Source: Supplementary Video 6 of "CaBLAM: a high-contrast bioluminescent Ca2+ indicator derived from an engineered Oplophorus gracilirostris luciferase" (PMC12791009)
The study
The authors engineer a luciferase-based calcium indicator that emits light without excitation, and test it in cultured cells, mouse cortex and zebrafish larvae.

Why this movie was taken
It is a proof-of-principle test of imaging that keeps spatial information, using an intensified high-speed camera and a 10x/0.5 NA objective. One 4 days post-fertilization larva carries CaBLAM (fused to mNeonGreen) under the Tg(elavl3) driver, which labels most postmitotic neurons; low-level muscle expression is not ruled out for these lines. It is head-fixed in 2% agarose with the tail (posterior to the pectoral fins) free, in the luciferin substrate vivazine (1:1,000). Single panel. Light was captured at 20 frames per second for 2 min; the printed clock runs from 0.00 to 119.80 s. Frames were dark-subtracted and smoothed in space and time, then the average image of the recording was subtracted, so the display shows differences from basal intensity (apparently yellow above, dark purple below). No scale bar.

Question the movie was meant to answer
Can bioluminescence be followed over time and space in a larva free to move its tail, and does the signal change, where, and in what relation to any movement?

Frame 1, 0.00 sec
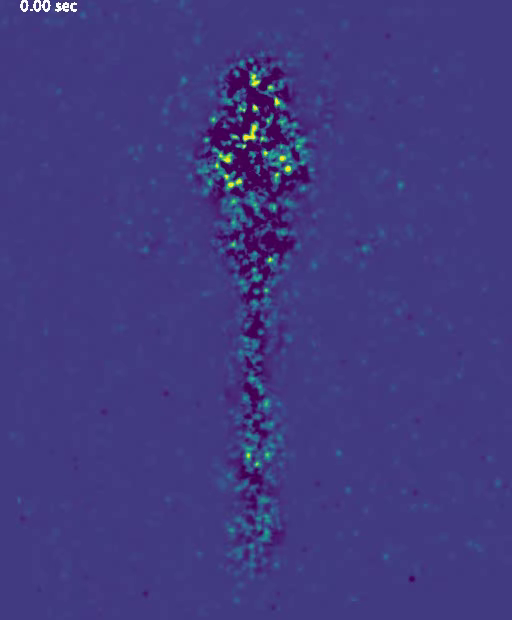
The larva's elavl3-driven neurons are making their own light. In each expressing cell, CaBLAM oxidizes furimazine, released from the vivazine the fish has taken up, and works faster when calcium binds its sensor domain; the fused mNeonGreen emits much of that energy. When neurons fire, calcium enters through voltage-gated channels, so emission should rise. In larval zebrafish, brain and hindbrain commands reach spinal motor circuits through descending axons, and these circuits contract the trunk muscle on alternating sides, bending the tail. With the head held in agarose and the tail free, the experiment asks whether light changes along this axis, and whether it does so with movement. Any low-level muscle expression would add a second calcium source.

At the start the larva appears to be at rest: its tail lies straight behind the head. Emission deviates from the recording average most strongly across the broad head, and more weakly along the narrow trunk and tail, probably because the brain holds the most expressing neurons. Points above and below average are intermingled, with no brain region or side of the body raised as a whole. At this photon-limited scale the bright specks are probably chance photon clusters rather than individual active neurons, and the dark patches need not mean inhibition.

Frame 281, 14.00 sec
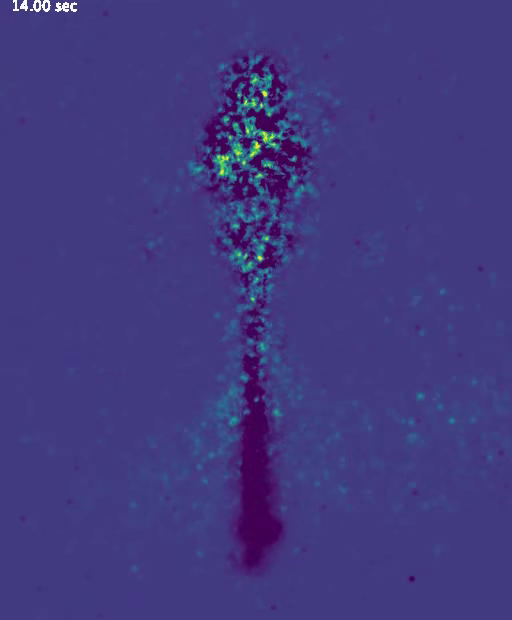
The larva has begun its first vigorous tail movement, after two small ones. Around 7.4-7.6 s and again at 11.4-12.0 s, the caudal tail dimmed along its resting line while faint light appeared beside it, as expected of small beats, and each time CaBLAM emission along the trunk rose slightly for about a second. Now the caudal half of the resting tail is a solid dark silhouette, while faint light fans out on both sides, reaching farther on one. The dark shape marks where the tail usually lies and is now missing from the average, so it does not show silenced spinal neurons. The rostral trunk still emits in place, so the bend pivots behind it.

Spinal circuits are probably driving alternating contractions of trunk muscle. At this age, swimming larvae beat their tails mainly at 20 to 40 Hz, bending most near the tail end (PMC7029186). That outpaces 20 frames per second and, with the temporal smoothing, spreads the tail's light into a fan. Some midbrain and hindbrain clusters look more continuous than before, but barely beyond earlier flicker, so a brain calcium rise is not yet established.

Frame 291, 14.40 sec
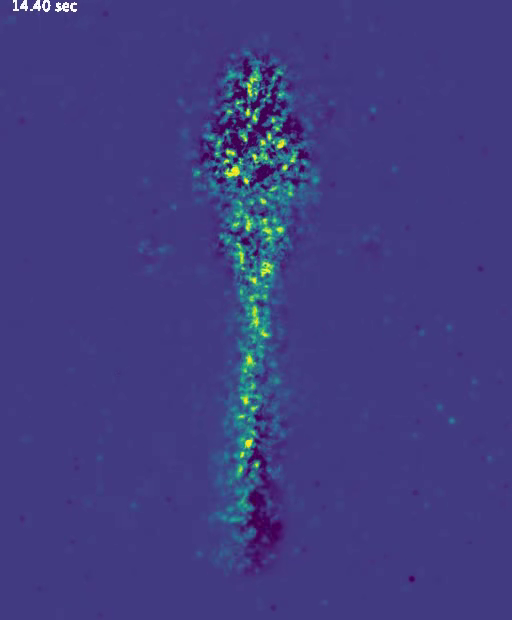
The swim bout is winding down, and CaBLAM emission along the body axis now stands clearly above its average. At 14.20 s the tail was still beating, but the caudal hindbrain and rostral trunk had begun to brighten. By 14.40 s the tail is nearly back in line, with its caudal part still slightly to one side, leaving a dark strip where it usually rests.

Displacement can explain paired bright and dark edges near the tip, but not the rise in the rostral trunk, which barely moves and was weaker at rest. This is far larger than the small rises after the earlier beats, so it is good evidence for a movement-linked calcium rise, though a body roll could contribute. Spinal neurons driving the bout have probably taken up calcium, which clears more slowly than firing stops. Contracting muscle, if it expresses CaBLAM, could add light; with aequorin in larvae, even a single muscle fibre can give a signal large enough to mislead (PMC5681248). In the head, individual points stay mixed, but light averaged over the midbrain-hindbrain region is already above its resting range, while the forebrain shows no clear rise yet.

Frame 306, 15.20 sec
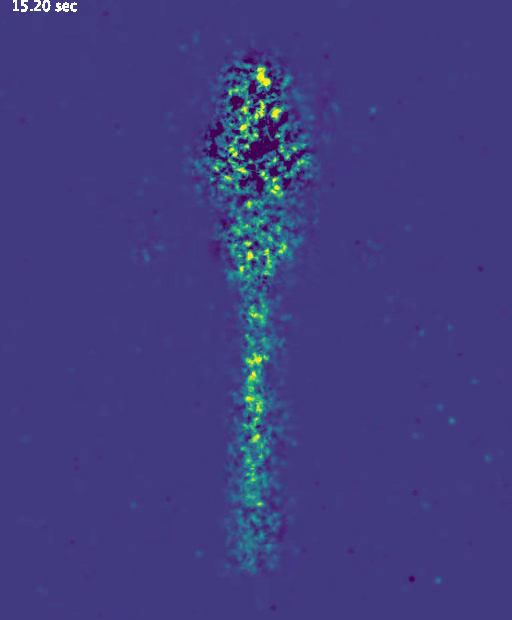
The spinal axis stays calcium-loaded after the bout ends, and the brain brightens with it. The tail is essentially back in line by 14.80 s, with no dark strip left, yet CaBLAM emission is highest around 14.60-14.80 s, as a nearly continuous band from the rostral trunk well into the tail. The band is raised on both sides of the midline with no darkened flank, so sideways displacement cannot produce it; a lasting focus change is not fully excluded.

By 15.20 s the band has broken into patches and dimmed, by about a fifth to a quarter along the trunk and mid-tail and slightly less just behind the head. Pumps and exchangers are probably clearing the calcium; indicator unbinding and temporal smoothing would also lengthen the decay. The brightest light hugs the midline, which fits spinal cord; the fainter flanks could be scattered light or muscle.

Individual bright clusters in the head still come and go within about 0.4 s, as chance photons would. Averaged over whole regions, however, the midbrain-hindbrain light peaks at 14.80 s and stays raised, and the forebrain is now rising too. Descending motor commands or sensory feedback could load brain neurons with calcium, although a slight head roll or scattered light could add to the change.

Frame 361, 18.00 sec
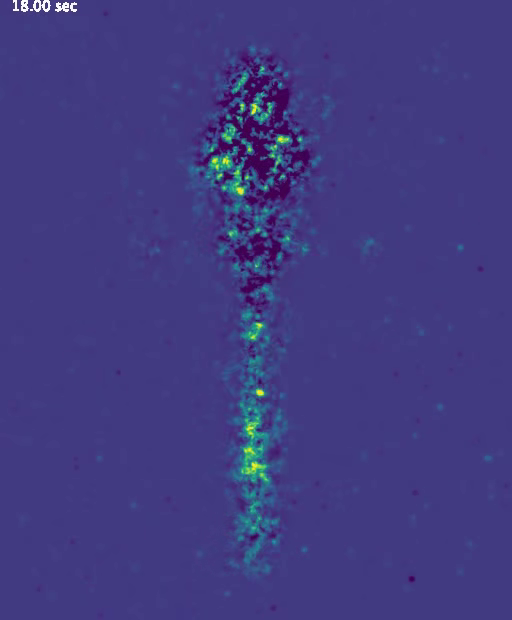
The body axis goes on recovering from the bout, with a gradient from head to tail: the region just behind the head resets fastest while the tail stays calcium-loaded. With the tail straight throughout, CaBLAM emission in the caudal hindbrain and rostral trunk drops steeply between 15.4 and 16.2 s, to a mix of points above and below average, and by 18.00 s keeps only about a fifth of its rise. The free trunk keeps a little under half. The mid-tail falls briefly, then holds a plateau near 70 per cent of its peak, as a patchy midline band more than 3 s after the tail came back into line.

Movement cannot explain a decline in a still animal. Caudal cells may have taken up more calcium, clear it more slowly, or go on firing, which a plateau would fit; expressing muscle could contribute. Bouts that carry the tail away also lower its average, so a resting tail can look modestly raised, but this offset should be constant.

In the head, the rise that accompanied the bout has largely subsided by about 16.4 s, and bright clusters again change place without a regional excess. The one-sided group near the midbrain-hindbrain at 18.00 s is not a lasting response.

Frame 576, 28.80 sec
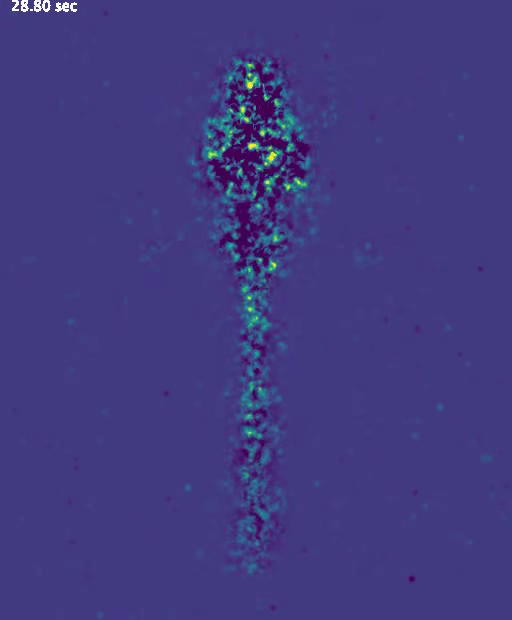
The tail leaves its plateau and gradually clears calcium, but the recovery is not yet complete. CaBLAM's midline band in the mid-tail holds until about 20.6 s, is down to roughly half its peak by 22 s, and still keeps about 30 per cent of its rise from 26 to 28 s, as scattered raised patches. The free trunk ahead of it keeps about a fifth, while the region just behind the head is close to rest. The tail stays straight, with no new bout.

The steady fade weakens the idea that the raised tail only reflects an average lowered by beating, because that would give a fixed offset. Substrate loss should dim the whole body, so local calcium clearance fits better. The same indicator lost most of its signal within about 2 s just behind the head, so its unbinding alone probably does not set the slow caudal decay. A plateau followed by a slow fade would fit lingering spinal activity; larger calcium loads or expressing muscle are alternatives.

Brain clusters, including a midline one at 23.40 s, keep changing place without a sustained regional response.

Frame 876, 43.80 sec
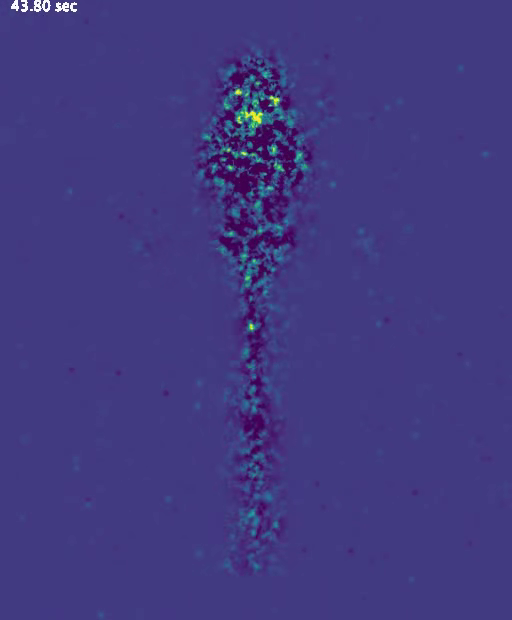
The spinal axis finally reaches a quiet state between bouts, with no tail movement up to 43.80 s. CaBLAM emission in the trunk and mid-tail keeps a faint remainder with a few raised midline patches to about 31 s, and settles at or below average only by about 35-36 s, some twenty seconds after the bout. Dark midline stretches persist at 43.80 s. Below average need not mean inhibition, because bouts raise the average that a resting cord is compared with. Slow substrate loss is unlikely to explain the decline, since the head does not dim alongside.

In the brain, a compact midline cluster lights up in the forebrain at 41.20 s, and another appears slightly farther back at 43.80 s. Both are larger than most earlier specks, but each is gone within about 0.4 s. Bright head clusters generally fade that fast, sooner than the calcium signal decays along the axis, so chance photons spread by the temporal smoothing are the likelier source. Neither accompanies a visible tail movement.

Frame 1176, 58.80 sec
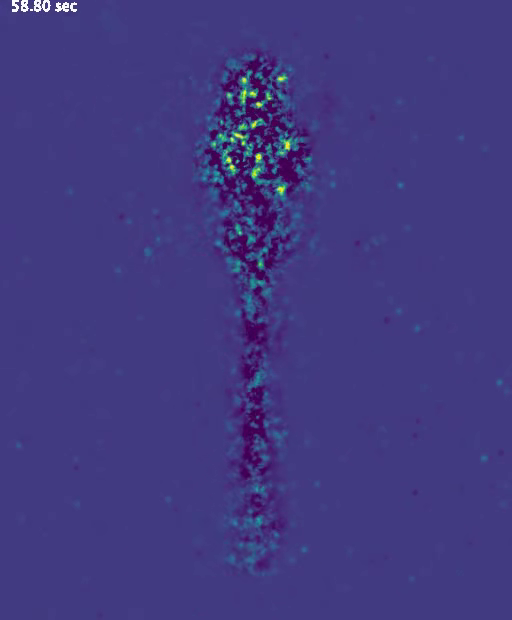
The larva makes a brief tail movement soon after 44 s, and its spinal axis responds and then returns to a low-calcium baseline. From 44.4 to 45.0 s the caudal tail is missing from its resting line, with faint light mainly along one side, so trunk muscles are probably bending it again, with smaller beats than at 14 s. CaBLAM emission along the trunk rises during the movement and peaks around 45.2-45.4 s, as the tail comes back into line, with the mid-tail close behind at about 45.6 s. It is back near baseline by 46 s.

Light that peaks as displacement ends again favours calcium entry, probably into spinal neurons, over movement alone. The rise is only about a third as large as after the vigorous bout and clears within a second, so the earlier slow tail recovery is not simply how the indicator behaves there. From about 47 s the trunk and mid-tail lie mostly at or below average with the tail straight, apart from a slight tip dimming near 50 s too weak to call a movement.

The head shows no sustained rise with the movement. A dense forebrain burst at 57.0 s lasts little more than one 0.2 s step, too brief to separate from a photon or camera event.

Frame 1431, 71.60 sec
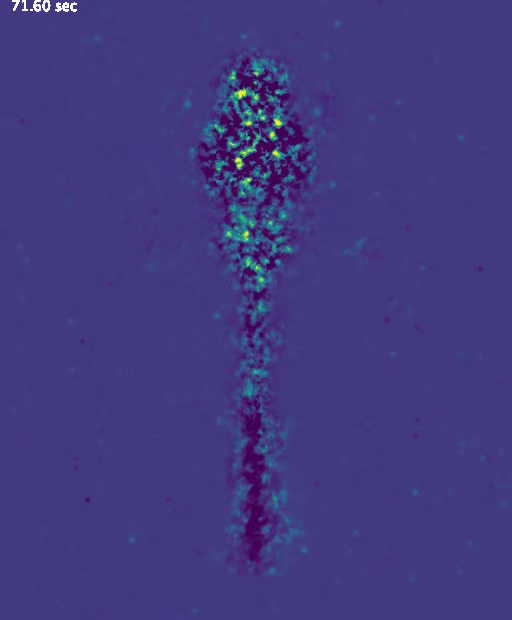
Another small tail movement is under way, about 26 s after the last. The spinal axis stays quiet and straight through 69.40 s; the caudal tail begins to leave its resting line at about 71.0 s, and by 71.60 s it is a dark silhouette flanked by faint light. Spinal circuits are again probably bending the tail through alternating trunk-muscle contractions. The flanking light stays close to the midline and is stronger on one side, so these beats are probably smaller than in the vigorous bout.

CaBLAM emission is meanwhile raised across the caudal hindbrain and in patches along the rostral trunk, more continuously than in the preceding frames. These parts barely move, so calcium entry into active neurons is a good explanation, although body roll or expressing muscle could contribute. The hindbrain houses neurons that drive spinal swimming circuits; its light peaks here only after the tail has started to move, and at 0.2 s per step the order of firing cannot be read. Forebrain and midbrain clusters still shift without a clear regional response. The recurrence strengthens the link between movement and axial light.

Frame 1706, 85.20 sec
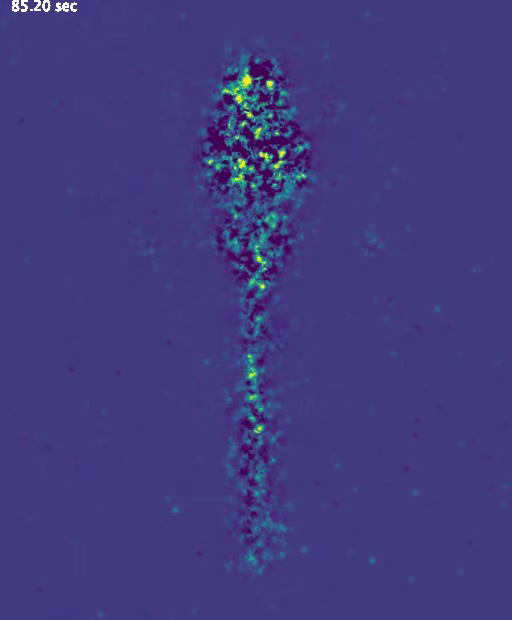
The spinal axis resets after the movement near 71 s, then is loaded with calcium again around another. The trunk's light peaked at about 72.2-73.0 s as the tail came home; by 73.80 s the tail is back in line and CaBLAM emission along it is only patchily raised, and from 76.00 to 80.60 s the rostral trunk leans below average. That aftermath is far weaker and briefer than the vigorous bout's, perhaps because fewer spinal neurons fired or fired for less time.

From about 82.4 s the caudal tail again leaves its resting line, with faint light mainly along one side, and it stays partly displaced for about two seconds, so spinal circuits are probably driving a prolonged series of small bends. The rostral trunk already glows at 83.00 s and is brightest near 84.2 s. By 85.20 s the tail is straight, yet a beaded midline band runs from the caudal hindbrain into the mid-tail. Glow without displacement again favours lingering calcium, probably in spinal cord, over movement alone.

A compact forebrain-midbrain group at 83.00 s accompanies the movement, but by 85.20 s the brightest points lie farther forward, so a brain response to these small movements remains unproven.

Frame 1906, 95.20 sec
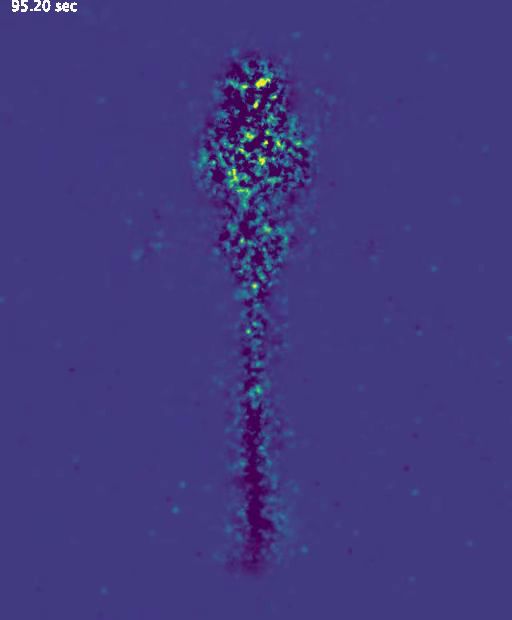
The spinal axis clears the calcium left by the movement near 83 s quickly, rests, and then another movement begins. The beaded midline band of CaBLAM emission is gone by 86.80 s, and the trunk and mid-tail stay mostly at or below average through 93.60 s with the tail straight. After the vigorous bout at 14 s the mid-tail took some twenty seconds to recover, so the indicator's unbinding cannot by itself set that slow decay; a smaller calcium load or shorter spinal firing is the likelier difference.

By 95.20 s the caudal half of the tail is missing from its resting line, with faint light close along both sides, so trunk muscles are probably beating it again. The rostral trunk carries only scattered points, weaker than in the movements near 71 and 83 s. This may be an early phase, before calcium has built up, or a weaker drive.

A midbrain cluster and a row ahead of it at 92.00 s have dispersed by 93.60 s, with no tail movement visible at either time.

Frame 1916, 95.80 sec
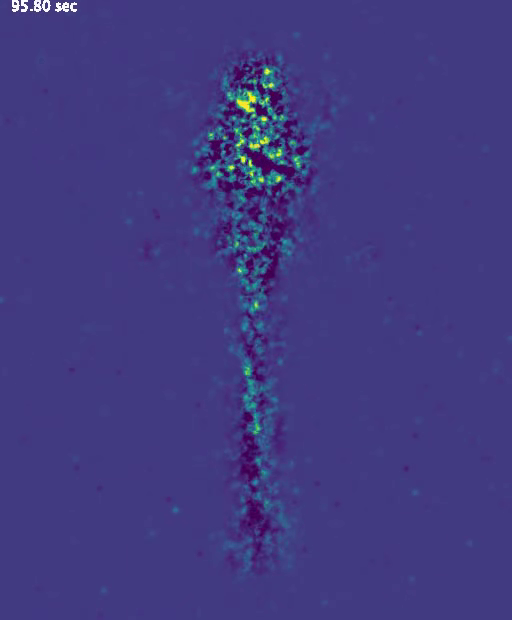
The tail movement that began near 95 s is winding down, but the tail has not yet come to rest. The dark silhouette breaks up from 95.40 s as light returns, mainly along one side, and by 95.60 s most of the tail is back near its usual line. At 95.80 s dark stretches remain caudally, with faint light on both sides of the tip, so trunk muscles are probably still producing small beats.

CaBLAM emission rises in mid-tail patches at 95.60-95.80 s, while the rostral trunk brightens only modestly. Calcium may be building in spinal neurons, but the returning tail also adds light. A dark strip along one flank of the caudal hindbrain and rostral trunk at 95.60 and 95.80 s suggests a slight roll or sideways shift, so these parts are less stationary than I assumed.

A midbrain cluster occupies nearly the same place at 95.40 and 95.60 s, then gives way to one in the forebrain. Two neighbouring time points are what temporal smoothing makes of a chance photon cluster, so this is not evidence of firing during the bout.

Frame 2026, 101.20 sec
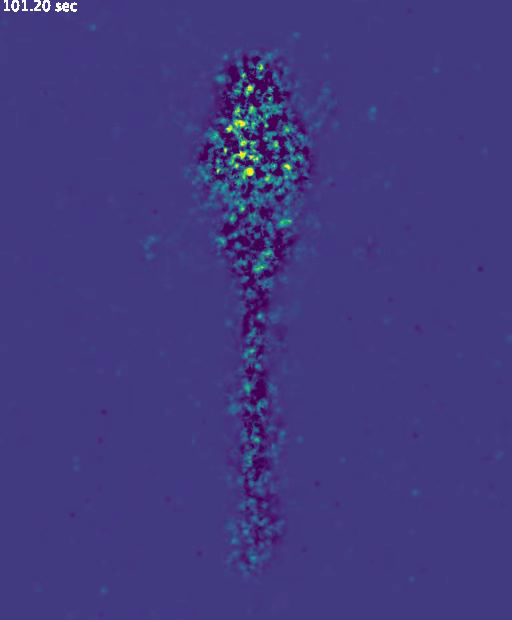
The movement ends and the spinal axis returns to baseline after only a small calcium rise. Small beats go on until about 96.2 s; by 96.60 s the tail is back on its resting line, and CaBLAM emission shows a few modest patches in the rostral trunk and mid-tail, nothing like the continuous band after the 14 s bout. These thin out over the next two seconds, and by 99.40-101.20 s the trunk lies mostly at or below average. So far the small movements have each left a rise no more than about a third of that following the one vigorous bout, so axial light seems broadly to grow with the strength of the movement; fewer spinal neurons, or shorter firing, probably left less calcium to clear.

The dark strip along the rostral flank is gone by 96.60 s, as expected if a brief roll or shift caused it.

Midbrain clusters, including a midline row at 96.60 s, again fail to persist in place. At 99.0-99.2 s, however, the whole midbrain-hindbrain region brightens for under a second, with clusters along its midline, while the tail lies still and the trunk stays dark. Spontaneous brain activity without a motor command is possible, but an event this short could also be a photon fluctuation.

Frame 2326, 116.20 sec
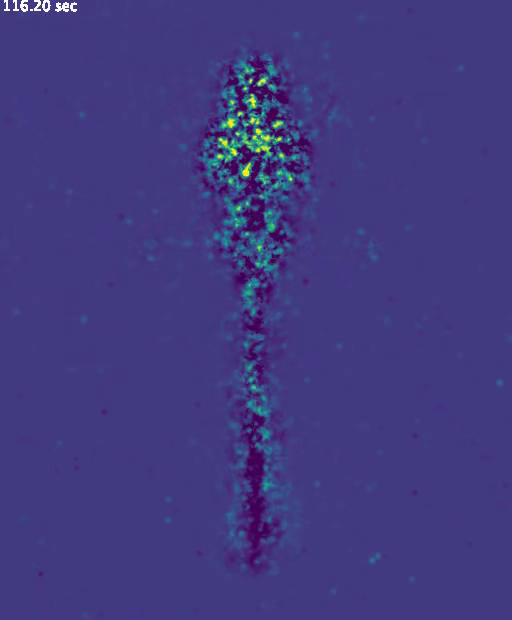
The spinal circuits drive two more small tail movements, with a quiet spell between. At 109.0-109.4 s the caudal tail leaves its resting line, with faint light close beside it, and it is back by 109.8 s. CaBLAM emission along the trunk rises slightly as the tail returns, the mid-tail reaches its brief peak near 110.0 s, and both are back near baseline within about half a second. This is the smallest calcium rise since the early beats, as expected of a weak, short motor drive. From about 111 to 115.6 s the tail is straight and the trunk and mid-tail lie at or below average.

By 116.20 s the caudal tail again leaves a dark silhouette with faint light along both sides, so trunk muscles are probably beating it, while scattered patches brighten from just behind the head into the mid-trunk. These are still weak, so calcium entry into spinal neurons is only suggested.

In the brain, a compact group beside the midline, probably midbrain, lights up at 113.80 s. It is large and solid, but it builds and fades within about 0.4 s, while the tail and trunk stay quiet. Chance photons spread by smoothing remain the likelier source, and nothing shows that it triggered the later movement.

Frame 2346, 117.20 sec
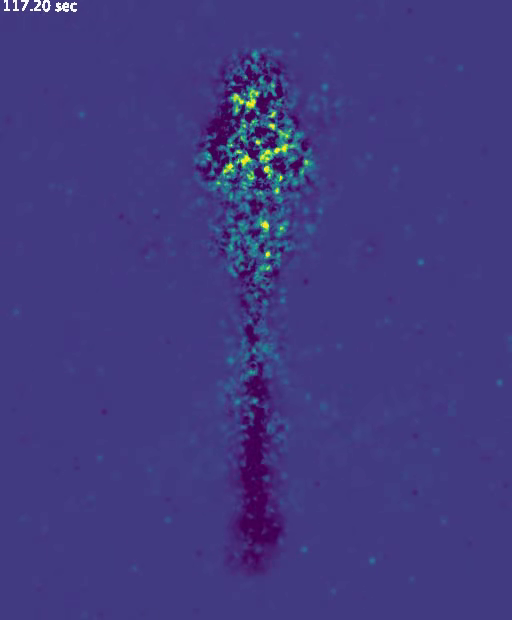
The spinal circuits briefly let the tail return to line, then drive a second, stronger movement. The tail refills its resting line by 116.60-116.80 s, with only patchy CaBLAM emission along the trunk. By 117.20 s it has swung away again, and the empty silhouette now reaches into the mid-trunk, so the bend begins farther forward than at 116.20 s. Trunk muscles are probably contracting along more of the body; whether this is a new bout or a resumption of the one at 116 s is unclear. The rostral trunk's light has spread to both sides, so calcium there is hard to judge.

The caudal hindbrain and rostral trunk brighten as a whole from 116.0 to 116.8 s, before the large swing and while the tail is returning to line. Neurons there may have taken up calcium from the small beats, or be firing ahead of the stronger movement. The brightest points gather near the midline, but dark flanks on the hindbrain, then on one side of the head, suggest the fixed head is rolling or shifting slightly, which could add to the change. The candidate midbrain group from 113.80 s has not persisted.

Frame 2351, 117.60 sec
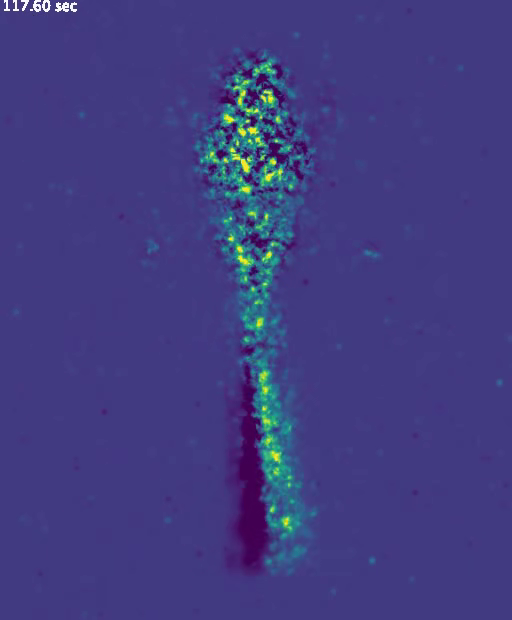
The larva's fast tail beating gives way to a slower bend held to one side, while calcium probably rises along the rostral spinal axis and in the brain. At 117.40 s the tail's light begins gathering on one flank, and by 117.60 s it forms a sharp, nearly straight tail lying almost one tail-width beside its empty resting line. To look this crisp, the tail must be almost still across the smoothing window, so trunk muscle on that side probably stays contracted or relaxes slowly. The displaced tail's brightness is not itself a calcium rise, because little basal light is subtracted there.

The rostral trunk, mixed and partly dark at 117.20 s, now emits CaBLAM light almost continuously from the caudal hindbrain to the bend. It moves far less than the tail, so calcium entry into spinal neurons is likely, although light returning to its usual place contributes.

The head brightens as well: averaged over the forebrain and over the midbrain-hindbrain region, light climbs from 117.20 to 117.60 s, as it did with the vigorous bout at 14 s. Two strong movements with the same companion make a brain calcium rise plausible, but the dark head flank fades over the same frames, so a slight head movement may contribute.

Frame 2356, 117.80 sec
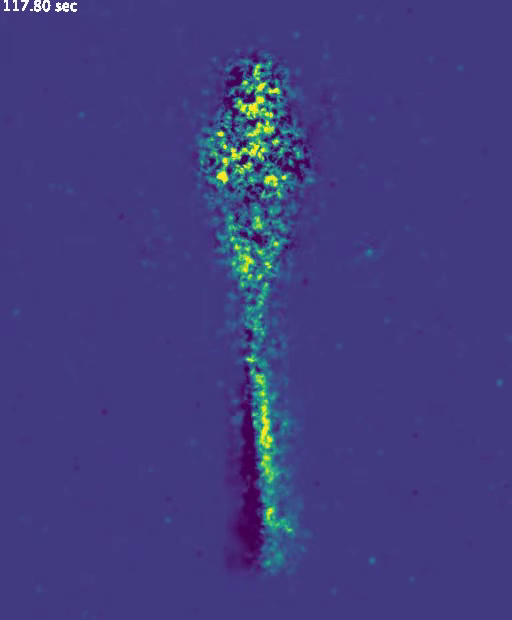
The larva is relaxing its held bend, and the tail drifts back toward its resting line more slowly than it beat moments ago. The tail still lies on the same side, now about half a tail-width out, and the empty strip has narrowed with its front end retreating caudally. Trunk muscle on the bent side is probably losing tension while the body's elasticity straightens the tail, though a weak opposing contraction would look similar.

CaBLAM light just behind the head is still rising, so the caudal hindbrain and rostral trunk are probably still gaining calcium as beating ends; the free trunk has levelled off. In the mid-tail, light has tightened into a narrow, nearly continuous line, as expected if calcium-loaded spinal cord is the main source. Its position beside the empty strip also reflects subtraction, so a further calcium rise there is not shown.

The forebrain and midbrain-hindbrain regions are now at or near their brightest of the whole recording so far. The individual clusters turn over, but the regional average keeps climbing after the tail has slowed, which favours brain activity or its lingering calcium over photon noise. A slight roll remains possible while the dark head flank persists.

